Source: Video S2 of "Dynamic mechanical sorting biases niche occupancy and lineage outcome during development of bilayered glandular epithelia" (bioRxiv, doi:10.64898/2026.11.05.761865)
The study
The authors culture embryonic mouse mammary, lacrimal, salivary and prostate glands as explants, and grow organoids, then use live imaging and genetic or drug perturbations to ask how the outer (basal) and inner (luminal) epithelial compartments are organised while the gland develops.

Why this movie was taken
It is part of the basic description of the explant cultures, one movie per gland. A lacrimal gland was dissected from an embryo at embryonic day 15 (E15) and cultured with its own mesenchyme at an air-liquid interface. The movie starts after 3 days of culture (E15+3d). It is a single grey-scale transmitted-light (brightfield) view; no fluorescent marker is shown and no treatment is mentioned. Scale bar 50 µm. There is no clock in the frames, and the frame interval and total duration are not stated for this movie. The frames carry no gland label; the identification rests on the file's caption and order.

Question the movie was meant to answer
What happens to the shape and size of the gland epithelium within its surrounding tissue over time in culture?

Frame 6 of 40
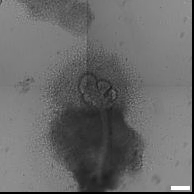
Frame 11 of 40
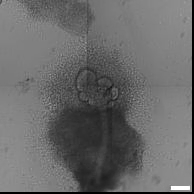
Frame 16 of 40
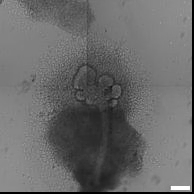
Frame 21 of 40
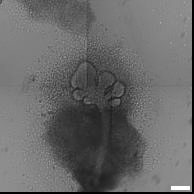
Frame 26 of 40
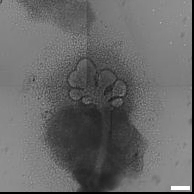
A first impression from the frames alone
One lobe keeps a persistent leading dome while clefts form in sequence: base of outer flank, then nearer the tip, then perhaps the inner side. Seen: the basal flank bud separates at about frames 6-16 and the shoulder notch at about frames 22-31. A dark line then enters from the middle-lobe side at about frames 31-40. The apical dome stays intact throughout, and no equal midline split of the tip appears. The first two clefts share a flank and the second lies closer to the tip. Established: terminal clefting and lateral branching are both reported in lacrimal gland. Inference: the lobe may act as a leader shedding lateral domes one at a time, with growth needed between clefts, rather than bifurcating evenly. One gland and three events cannot establish a rule.

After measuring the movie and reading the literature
Gland lobe notches in turn, without clear leader
In one cultured mouse tear gland the largest lobe is notched three times in turn while its rounded top stays unsplit, but from the second notch on the side lobes grow outward at least as fast as the top, so this fits ordinary uneven splitting better than a lasting leader tip.

Two tests that the proposed rule needs cannot be run: there is no second lacrimal movie, and no depth. What follows concerns one lobe and three clefts.

The description is right, for 3 of 3 clefts. A bud pinches from the base of the largest lobe's outer flank (visible by frame 7, separate by 11-16), a notch appears on the same flank nearer the tip (frames 22-26), and a short dark line then enters from the side facing the middle lobe. The third, offered as 'perhaps', is real: its contrast rises to about 16 grey levels by frame 40, beginning near frame 35, without a matching trend in control columns. The apex stays a smooth dome. Drift is at most 0.3 px.

The interpretation, a leading dome that sheds lateral domes, is only partly borne out. In its favour, clefts 1 and 3 cut off small side lobules, and over frames 12-22 the apex was the fastest edge measured (0.75 px per frame, against 0.57-0.63 elsewhere). Against it, the lead is lost. Over frames 22-40 the apex moves at 0.39, the flank lobe at 0.48 and the first bud at 0.52; only the middle lobe is slower, at 0.27. Apex and flank each gain 8.0 px. The notch between them creeps at 0.10-0.17, whichever of seven centres is used. Just before it formed, the lobe was a triangle with a nearly straight outer face, and the two daughters end at similar size. I infer that this one cleft of three is a near-equal split on a tilted axis, deepened mainly by growth on either side of a stalled point. The cause is untested: no cells, matrix or forces are visible.

Other organs show no shared rule: 0 of 4 other movies reproduce the full sequence, and one salivary lobe splits near its midline before being notched on a flank, while others split unevenly.

The preprint shows this gland in four unlabelled stills (Figure 1B), counts branches (Figure S1D) and shows fixed lacrimal explants, but I found nothing on cleft order. The scale bars of figure and movie disagree about four-fold.

The nearest paper, PMC5627580, already reports that lateral branches and terminal bifurcations coexist in lacrimal glands at apparently stochastic positions. What remains new is one timed example with edge speeds. I judge the observation sound, a lasting leader unlikely, and the interest low.

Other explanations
1. Leading dome shedding lateral domes one at a time (first reader). For: small lobules at clefts 1 and 3, intact apex, fastest apex at frames 12-22. Against: from frame 22 the flank lobe and even the first bud advance as fast as or faster than the apex (0.48, 0.52 against 0.39), and the cleft 2 daughters are similar in size. Lateral shedding may describe 2 of 3 clefts; a persistent leader through all three is about 0.15.
2. Slow trifurcation by shoulder and inner notches at nearly one level (y about 70 and 75). Against: onsets about 12 frames apart and a tiny third lobule. About 0.1.
3. Crowding by the middle lobe and dark tissue sets which side clefts first. For: the first two clefts are on the free flank. Against: cleft 3 forms on the crowded side. Untestable here; may act alongside any of these.
4. Midline splits in depth hidden by projection. Not excluded.
5. Seam, compression or drift artefact. Drift at most 0.3 px, and no cleft follows the seam at x about 86. Under 0.03.

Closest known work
Nearest: PMC5627580 (passages read), mouse lacrimal gland E15-E18, including culture. Same: lateral branching and terminal bifurcation both seen in all studied E18 glands. Differs: classified from finished trees, with positions that seemed stochastic; I saw no time-lapse of one lobe in what I read. Left as new: only the timed sequence and edge speeds in one lobe.
PMC5954160 (passages read): salivary time-lapse with cleft initiation points; clefts attributed to differential growth and buckling. Differs: organ, no leader or order analysis in what I read.
PMC10300433 (passages read): live mammary explants, tip bifurcation against side branching. Differs: organ.
PMC3787747 (review, passages read): lateral, bifurcating and trifurcating modes; in lung domain branching buds appear on one side, then another, the nearest analogue of the claimed order.
PMC6546953 (passages read): FGF control of lacrimal bud and stalk; no match for cleft.

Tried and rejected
- My first verdict, 'interpretation not supported', was too strong: the apex was fastest before cleft 2 and only 1 of 3 clefts is a near-equal split. Changed to partly supported.
- Closed-contour tracing jumped to the middle lobe or dark tissue before about frame 19; only the open outer arc and fixed lines were used for speed.
- Hull-defect notch depth understates the thin notch; replaced by radial tracking. The notch tip is thinner than the tracer resolves late on.
- Dark-column count for cleft 1 saturated.
- Early-frame speeds are less certain because the rims are fainter.

